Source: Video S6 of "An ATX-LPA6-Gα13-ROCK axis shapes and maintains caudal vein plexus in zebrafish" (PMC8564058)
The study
The authors use zebrafish mutants and inhibitors to ask what autotaxin (ATX, a secreted enzyme that makes the lipid LPA) and LPA receptors do in the caudal vein plexus, a network of fine veins in the embryonic tail.

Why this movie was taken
It follows the caudal vessels of one living ATXb knockout (atxb-/-) Tg(fli1:EGFP) embryo; a wild-type embryo was filmed the same way for comparison. EGFP (shown in white) marks endothelial cells, so bright outlines are vessel walls. Single panel: a confocal cross-section through the caudal region, where the paper places the caudal aorta and the caudal vein or its plexus; nothing is labelled. Stated timing: from 26 h post fertilization, every 20 min for 4 h. That is about 13 time points, fewer than the roughly 79 distinct frames, so the time per frame is unsure. No scale bar or clock.

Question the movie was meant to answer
How do the shape, size and number of vessel lumens in the cross-section behave over these hours in an embryo lacking ATXb?

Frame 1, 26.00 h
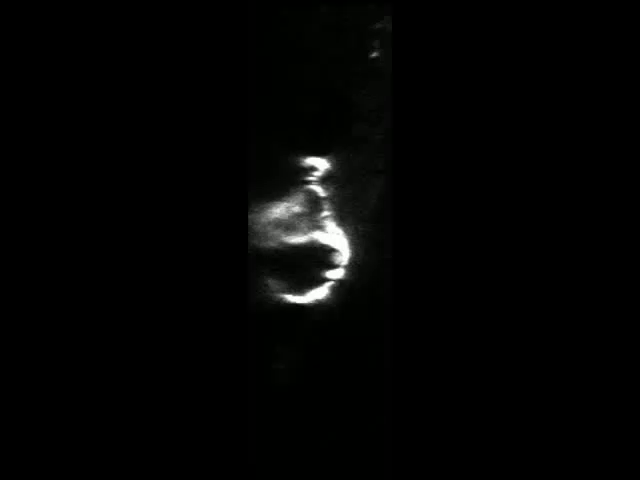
Endothelial cells, reported by fli1:EGFP, line the two axial vessels of the embryonic tail: the caudal aorta, which carries blood tailward, and below it the caudal vein, which returns it. In wild-type zebrafish from about a day of development, venous cells sprout ventrally, connect and open lumens, turning a simple vein into a plexus (PMC10706262). Autotaxin converts lysophospholipids to LPA, whose G-protein-coupled receptors can alter the cytoskeleton and junctions of endothelial cells (PMC4657331). This embryo lacks ATXb, though other autotaxin, such as ATXa, may still supply some LPA. The test is whether its vessels hold their calibre, split or collapse.

At the start, one large ventral lumen of the caudal vein is already open, its dark cavity bounded by thick endothelium above, laterally and below. The lateral wall is made of separate bright masses, one bulging inward, perhaps a cell body or the start of a fold; the thin gaps between them could be attenuated endothelium rather than breaks. Above, a bright band reaches inward from the lateral wall and sets off a hazier compartment with a thin near wall and a sloping roof. This is probably a dorsal part of the vein, because a separate small, thick-walled hook of endothelium sits above its roof, where the aorta should run. The haze could be wall seen face-on or cells filling the space. The far walls fade, probably from signal loss with depth, so closure there cannot be judged. No ventral plexus channels are resolved in this section.

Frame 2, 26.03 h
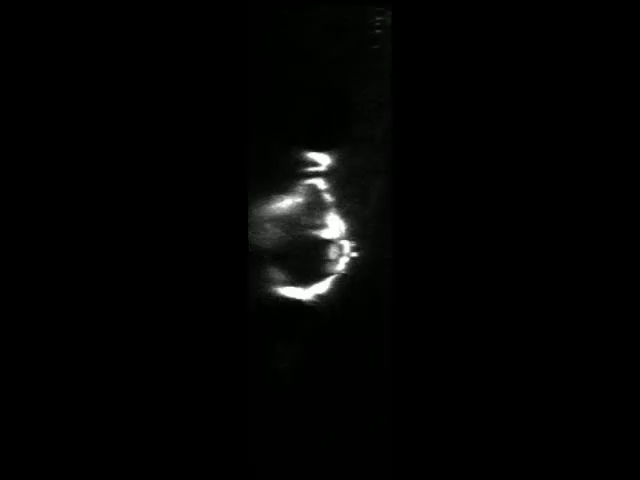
The ventral venous lumen stays open as a single cavity of roughly the same height, but the endothelium around it is arranged differently. The band that roofed it and set it off from the hazy dorsal compartment was long and nearly continuous. Now it is a thick wedge at the lateral corner that tapers inward, and the rest is too faint to trace, so the two spaces look less clearly separated without proof that they have merged. Both probably belong to the vein. The inward-bulging lateral mass is no longer distinct. A thinner wall segment lies there instead, with short outer spurs that could be endothelial protrusions or motion streaks, and a dimmer rounded body on its luminal side, perhaps a protruding endothelial cell or a blood cell. The floor remains thick and continuous.

The dorsal hook, probably the aorta, now stands clear of the venous roof and shows an upper and a lower wall with a narrow space between them.

Endothelial cells can flatten and slide along their junctions, but so much change in a nominal two minutes suggests a longer true interval or a shifted section plane. Neither lumen collapse nor splitting is established, and nothing here can yet be assigned to loss of ATXb.

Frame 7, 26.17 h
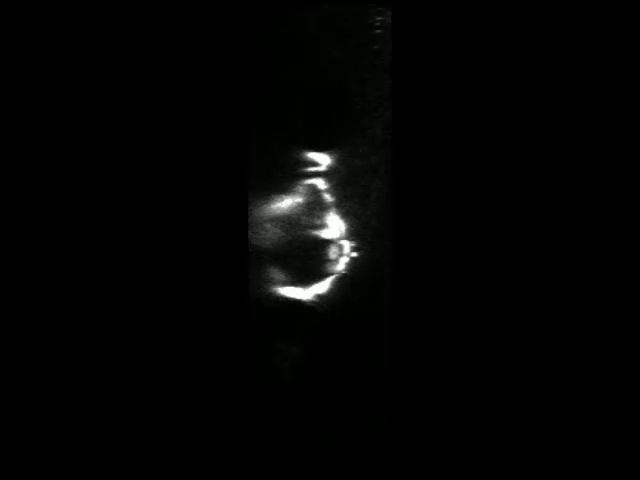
The vessels show no resolvable change: the ventral venous lumen remains one open cavity of the same size, the wedge of endothelium at its upper lateral corner keeps its outline, and the thin near wall of the dorsal compartment keeps the same bright segments and faint gaps. Living endothelium in a tail with beating flow would probably show at least slight shifts, so this exact match means one acquisition is being repeated. Each image is held for about six frames, so the 145-frame file carries about 25 images: some 10 min apart if the run lasted the stated 4 h, or 20 min apart only if it lasted about 8 h.

This stillness is therefore not evidence that the mutant vessel is stable. Nor does the unmoving rounded body inside the lateral wall help decide between a bulging endothelial cell and a blood cell. It does show that the abrupt wall rearrangement there spans at least about 10 min, long enough for endothelial cells to change shape and slide along junctions, although a shifted section plane remains possible.

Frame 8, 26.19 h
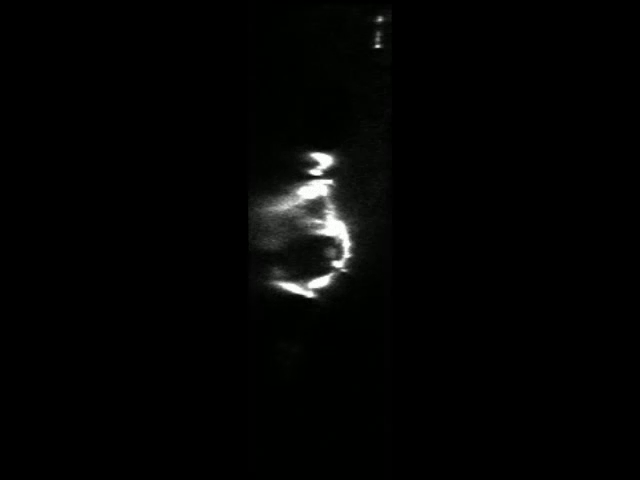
The venous endothelium has rearranged around a ventral lumen that stays single and keeps about the same calibre. This is a new acquisition, about 10 min later if the run lasted 4 h. The lateral wall, previously in pieces, is now one nearly continuous band from the upper corner downward, consistent with endothelial cells spreading and realigning along their junctions, though a slight change of section could also join them. Most of the outer spurs are gone, so they were short-lived protrusions or motion streaks rather than stable sprouts.

The floor's single thick band is now two overlapping masses, the outer one ending ventrally beyond the inner. They may be neighbouring cells sliding apart, or the first step of a ventral sprout or fold, but no second lumen is open between them. The venous roof beneath the probable aorta has changed as much, from a thin arch to a thick mass, probably a cell body entering the section, and the compartment below it is still hazy. At the upper corner, two prongs now extend inward, possibly remnants of the band that divided the vein. The rounded luminal body persists in place but dimmer, favouring an attached cell over one carried by flow.

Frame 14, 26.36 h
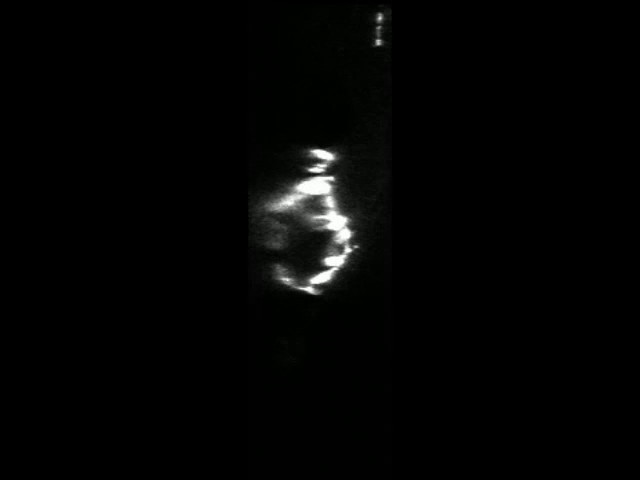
The venous endothelium keeps reshaping around one open ventral lumen, and the change again comes in a single step, about 10 min on the 4 h timing. The lateral wall, which had become a nearly continuous band, is now a chain of thick masses joined by thin segments, the lowest bulging into the lumen. This probably reflects cell bodies thickening between flattened margins as cells shift along their junctions, though a slightly different section could also do it. The earlier smoothing was therefore not lasting consolidation.

The lower lateral side now slopes inward, so the lumen tapers ventrally without closing or dividing. In the floor, the inner mass now meets the lateral wall, while the outer one has thinned to a faint strip with a small ventral tip. No cavity has opened between them, which weakens the sprout reading. The rounded luminal body is now only a dim patch against the wall, compatible with an attached cell flattening, but its identity remains open. The dorsal part of the vein stays hazy under its thick roof, and the probable aorta above remains a small hook.

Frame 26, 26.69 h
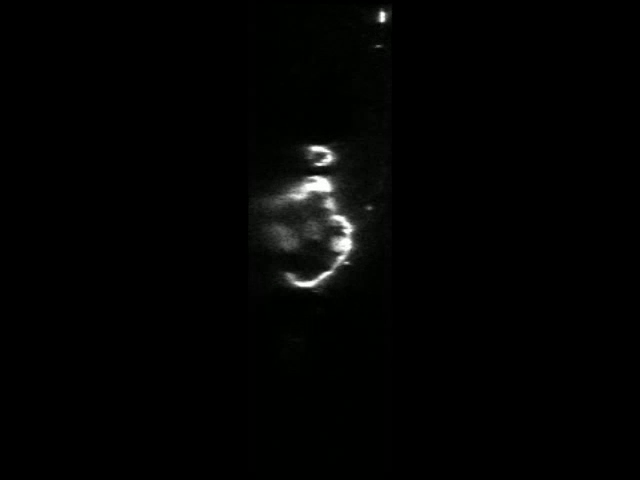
The venous endothelium has smoothed around a ventral lumen that remains single and open, over two steps, about 20 min on the 4 h timing. First, the upper lateral masses joined into a curved band, while a blocky mass still jutted inward below and the floor drew out a short ventral spur. Then the block and spur disappeared, leaving a thin, continuous lower wall and floor. The floor rises in that second step, so the whole vein is about 5% shallower. Endothelial cells probably spread and aligned along their junctions, although the block's straight edges suggest motion during scanning and a plane shift remains possible. The spur's loss favours a transient protrusion over a ventral sprout.

One rounded mass stays on the lateral wall, probably an endothelial cell body. The hazy luminal patches change at each step, so they could be moving blood cells or blurred far-wall signal.

Dorsally, the hook now curls around a dark centre, the sign of a small lumen opening or coming into section. Its place directly above the vein and its lumen both fit the caudal aorta. Its upper and lower walls have moved a little farther apart.

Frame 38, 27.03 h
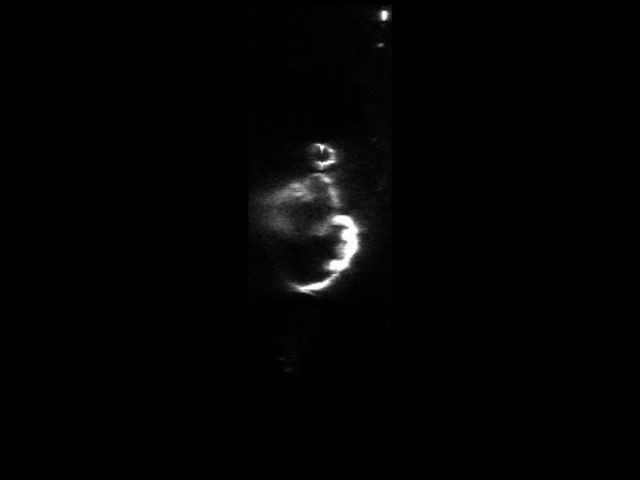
The endothelium changes shape in two further steps, about 20 min on the 4 h timing, while the ventral lumen stays open with little change in calibre. First, its lateral wall joined into a thin, angular band with a small inward projection low down. It then became a thick, lobed wall bulging inward. Cell bodies have probably moved or rounded up into this section, so the smoothing was again temporary; a plane shift remains possible, because the bright roof mass above thinned to a faint arch in the same step. The floor has settled back ventrally, regaining the height the vein had just lost.

The probable aorta changes most clearly: its thick hook becomes a thin, almost closed ring around a dark centre. Small spikes point from its roof and floor at the same position, perhaps a brief contact across the lumen or a scanning fault.

In the vein, a hazy strand runs inward from the upper lateral corner, partly separating the dorsal compartment from the ventral lumen. It could be what is left of the earlier dividing band, or a fold. It does not visibly cross the lumen, so splitting is not established.

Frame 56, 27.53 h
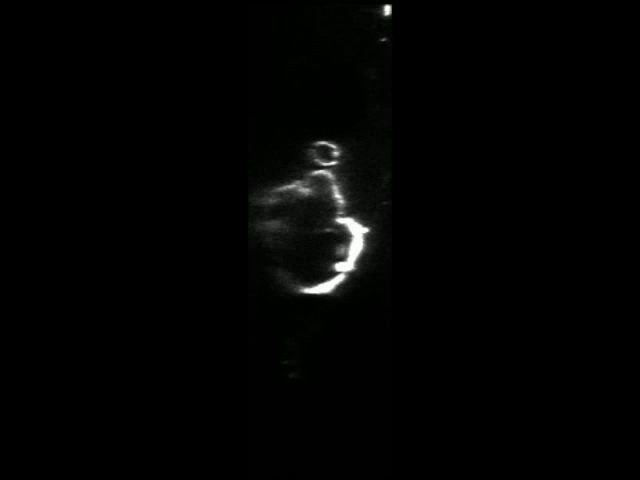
The dorsal part of the vein clears over three steps, about 30 min on the 4 h timing. The haze that filled it falls to well under half, leaving a dark space open to the ventral lumen. The hazy strand did not grow into a partition. It gave way to a hazy body near the upper lateral corner, then to a short, thin streak that persists over two steps, perhaps the last tether of the earlier band. In normal plexuses, thin endothelial bridges across a lumen thin and break within an hour or two (PMC10706262). A compact bright body higher up lasted one step, possibly a passing cell. Cells leaving or flattening could clear the space, as could a small plane shift.

The aorta now resolves as a nearly closed ring around an open, round lumen. Its spikes disappear in the first step, and its height is about twice that of the early hook.

The lateral endothelium smooths, but its low inward shelf persists throughout, lengthening then blunting, which favours a stable cell body or fold over motion. The outer corner spur also lasts, perhaps as a protrusion. The vein is, if anything, slightly taller, with no established splitting or collapse.

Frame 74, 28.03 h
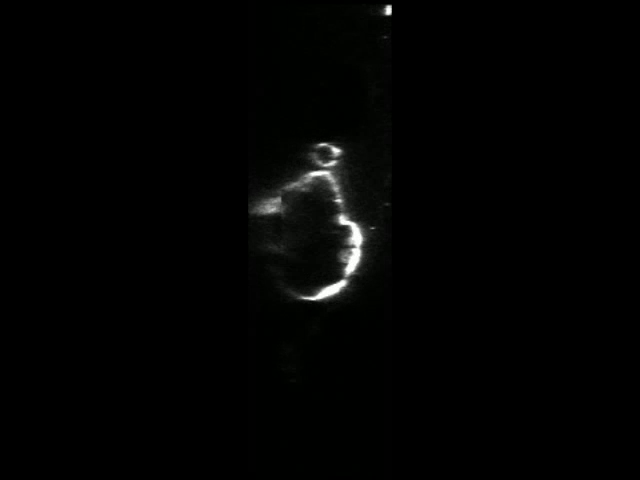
The vein now reads as one continuous, pear-shaped lumen, over three steps, about 30 min on the 4 h timing. Its roof and thin upper wall run down into the thick lateral endothelium and floor, and the dorsal space is now as dark as an open lumen, with no partition visible. The floor settles ventrally, so the vein is about 5% taller; nothing suggests collapse.

The low inward shelf vanishes in the first step, so it was a longer-lived but still temporary cell bulge or fold, not a stable one. The outer spur shortens and is gone a step later, without becoming a sprout, and the luminal streak fades, so no septum formed. A hazy patch on the far side brightens for one step, possibly a passing cell or far wall. The lateral wall then shows a narrow cleft that persists over two steps, perhaps a thin junction between two cell bodies, though its horizontal edge could come from scanning. The hazy body on its luminal face stays, favouring an attached cell.

The probable aorta above remains a small open ring, with only slight changes in outline.

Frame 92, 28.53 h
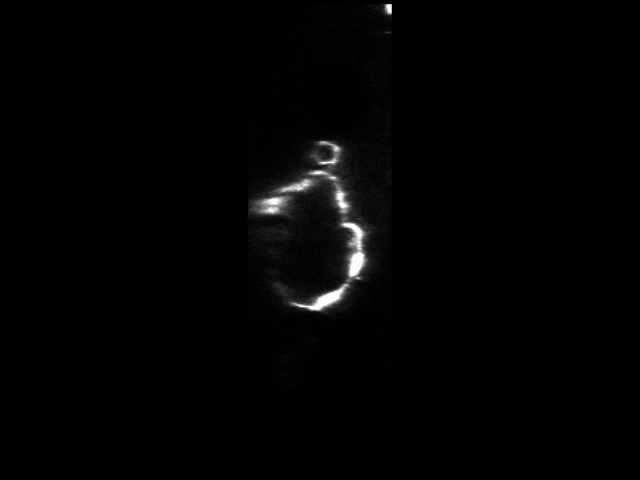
The vein lengthens modestly in cross-section over three steps, about 30 min on the 4 h timing. Its floor and upper lateral corner settle ventrally while its roof hardly moves, leaving one open pear-shaped lumen about 8% taller than before. This continues the earlier ventral settling. Blood pressure or tail growth could drive it, as could a small plane shift.

The lateral endothelium seems to stretch and redistribute. The cleft first widens, then is bridged by thin wall, while the upper mass flattens into a curved band and the lower one becomes compact. Cells are probably spreading between thicker cell bodies, so the cleft was no lasting gap. The hazy luminal body shrinks to a remnant against the wall, again favouring a flattening attached cell. Thin wall now joins lateral mass to floor, and the small outer spur beside it has not become a sprout.

The far roof sharpens into two strands, perhaps overlapping cells or a joining vessel. The probable aorta keeps its calibre. The vein shows neither splitting nor collapse, but without the wild-type comparison this cannot be attributed to ATXb loss.

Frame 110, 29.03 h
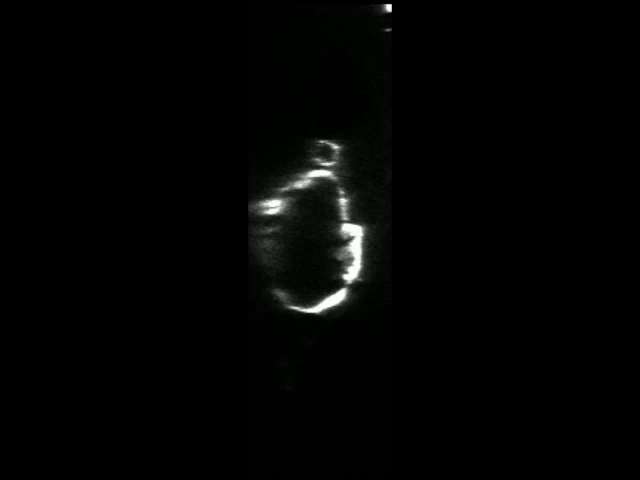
The venous endothelium thickens along its lateral side over three steps, about 30 min on the 4 h timing, while the vein stays one open lumen of nearly unchanged height, so its earlier lengthening has paused. First the curved upper band becomes a blocky mass. Then a narrow strip joins it to the compact lower mass, and finally the two form one thick wall with a ragged luminal face. Cell bodies have probably crowded or shifted into this section, although the notches' horizontal edges suggest some motion during scanning. The wall above first gathers into a compact mass, then thins again, perhaps as a cell flattens or leaves the plane.

The thin link between lateral wall and floor fades to a narrow gap, more likely attenuated endothelium than a breach. The outer spur brightens, then dims, still without becoming a sprout.

Hazy signal on the luminal face expands again, so the earlier reading of one attached cell steadily flattening now looks too simple; bulging endothelium or successive blood cells fit too. The probable aorta dims and looks more angular but stays open at similar calibre.

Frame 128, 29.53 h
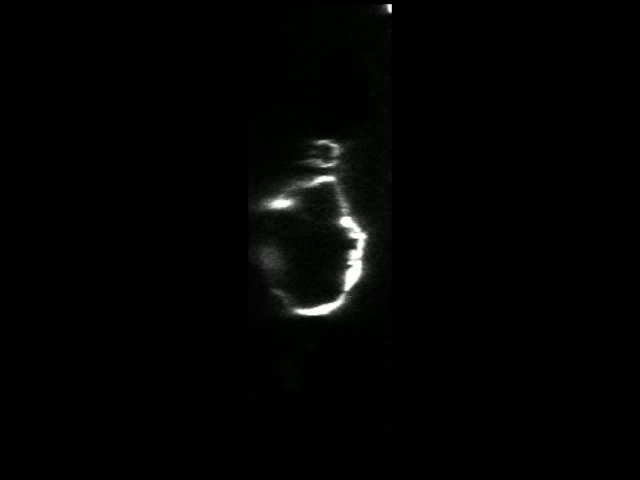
The lateral venous endothelium thins and spreads again over three steps, about 30 min on the 4 h timing, reversing the recent thickening while the vein stays one open lumen of similar height. The wall first stays massive as its hazy luminal signal shrinks. It then divides at a narrow cleft into an upper block with small dark pits and a compact lower mass. Finally the upper block becomes a thin, notched band bowed slightly outward. Cells crowded into this section have probably flattened or moved on. The pits last one step, perhaps gaps between overlapping cells rather than new lumens.

Thin wall again links lateral mass to floor, supporting attenuated endothelium over a breach. The hazy signal on the wall's luminal face is now gone, so it was not a lasting part of the wall, and the outer spur disappears without sprouting. Deep across the lumen, a separate dim patch holds nearly the same place, so it is probably far wall rather than a passing blood cell.

The venous roof settles slightly away from the probable aorta, widening the space between them. The aorta stays open and is, if anything, a little taller, though its deep side is poorly resolved. The two far-roof strands merge into one mass, favouring overlapping cells over a joining vessel.

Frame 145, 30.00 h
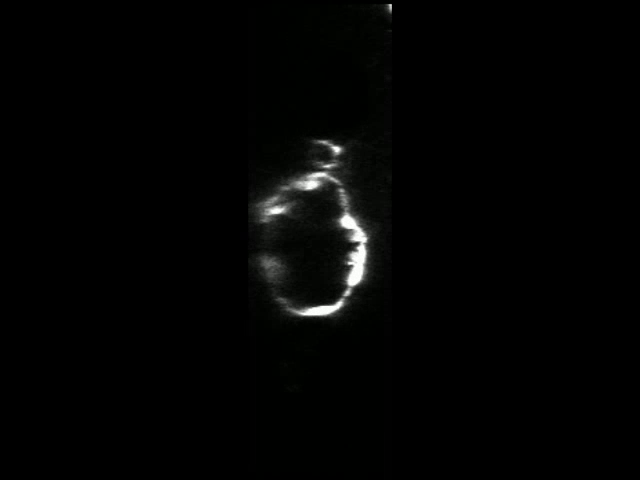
The vein rounds out over two steps, about 20 min on the 4 h timing, and ends as one open, oval lumen. Its straight, thin upper wall first bows outward and the roof rises slightly toward the probable aorta, reversing their recent separation; the floor barely moves, so the change is mainly in shape. Internal pressure or endothelial cells relaxing and spreading could round the wall, as could a small plane shift.

The far roof separates into two strands again, and a second layer beneath the apex brightens into a compact body, probably an overlapping endothelial cell. The earlier merging was therefore temporary, and a joining vessel cannot be excluded. The lateral wall thins, then thickens with ragged luminal projections, again without lasting consolidation, while its thin link to the floor persists. The aorta's floor dims and its deep side stays unresolved.

Across the movie, this section shows persistent wall remodelling around a vein whose ventral lumen never closed. Its hazy dorsal part cleared to join that lumen, and the whole profile ended nearly a fifth taller than it began, with no established lasting splitting, collapse or ventral sprout. Whether ATXb loss explains this requires the wild-type comparison.

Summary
Endothelial cells, reported by fli1:EGFP, enclose flowing blood and can change a vessel's shape by spreading, bulging and sliding along their junctions. ATX-derived LPA can influence these behaviours; this embryo lacks ATXb, although ATXa may still supply some.

At 26.00 h a bright endothelial band set off a dark ventral lumen from a hazier dorsal compartment, both probably venous, beneath a small hook that is probably the caudal aorta. The band broke up in the next image, and the hook became a ring by 27.03 h. The dorsal haze then cleared, so by 28.03 h the vein was one pear-shaped lumen. It dipped slightly in height to 26.69 h, then grew about 30% to 30.00 h, mostly by 28.53 h, ending oval.

Meanwhile, the lateral wall alternated between thin bands and thick, lobed masses, probably as cell bodies moved through the section. Small outer spurs came and went without becoming sprouts. The file holds 25 images: about 10 min apart if the run lasted 4 h, or 20 min apart if it lasted 8 h. Fast movements were missed.

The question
Largely yes for this one section. The ventral venous lumen stayed open throughout, with no established collapse, lasting division or new ventral channel. Apparent venous spaces fell from two, partly divided, to one; the vein ended nearly a fifth taller than at the start. The probable aorta opened from a hook to a ring and roughly doubled in wall-to-wall height between 26.03 and 27.25 h, then grew slightly more.

The companion cross-section, presumably the wild type by file order, behaves differently. It too starts with a large venous lumen, but a side channel pinches off, a ventral sprout joins below, and by about the middle of the run several small vessel profiles replace the large one. Its aorta also enlarges, so aortic opening is not peculiar to the mutant. The mutant's failure to subdivide fits a role for ATXb, but these are single embryos, levels may not match, far walls are faint, and poor blood flow could contribute: in embryos without heartbeat the venous part inflates and no network forms (PMC10706262).

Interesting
1. The band across the vein broke up and the dorsal space cleared (26.00 to 28.03 h), the opposite direction to the companion embryo. Two venous channels may have fused, a fold retracted, or cells filling the space left. A thin streak near the band's former level lasted until about 28 h, perhaps its last tether; in normal plexuses such thin bridges break within an hour or two (PMC10706262). A section shift could mimic it, so confidence in fusion is low to moderate. Full-depth volumes with a junction marker and a dye injected into the blood would show whether the spaces were connected.

2. The probable aorta changed from a hook to an open ring (26.00 to 27.03 h). Its lumen may have opened or rounded in this section, or the plane may have moved. The ring is clear; its cause is uncertain. Tracking it through adjacent sections alongside red-cell flow would test this.

3. The lateral venous wall repeatedly thickened and thinned, while the floor usually stayed smoother. Cells may be migrating or changing shape mainly on this side. I am fairly sure of the reshaping, but unsure that it is regional, because the far wall is faint. Nuclear and membrane reporters, imaged faster in mutants and siblings, could separate migration from bulging and attached blood cells.

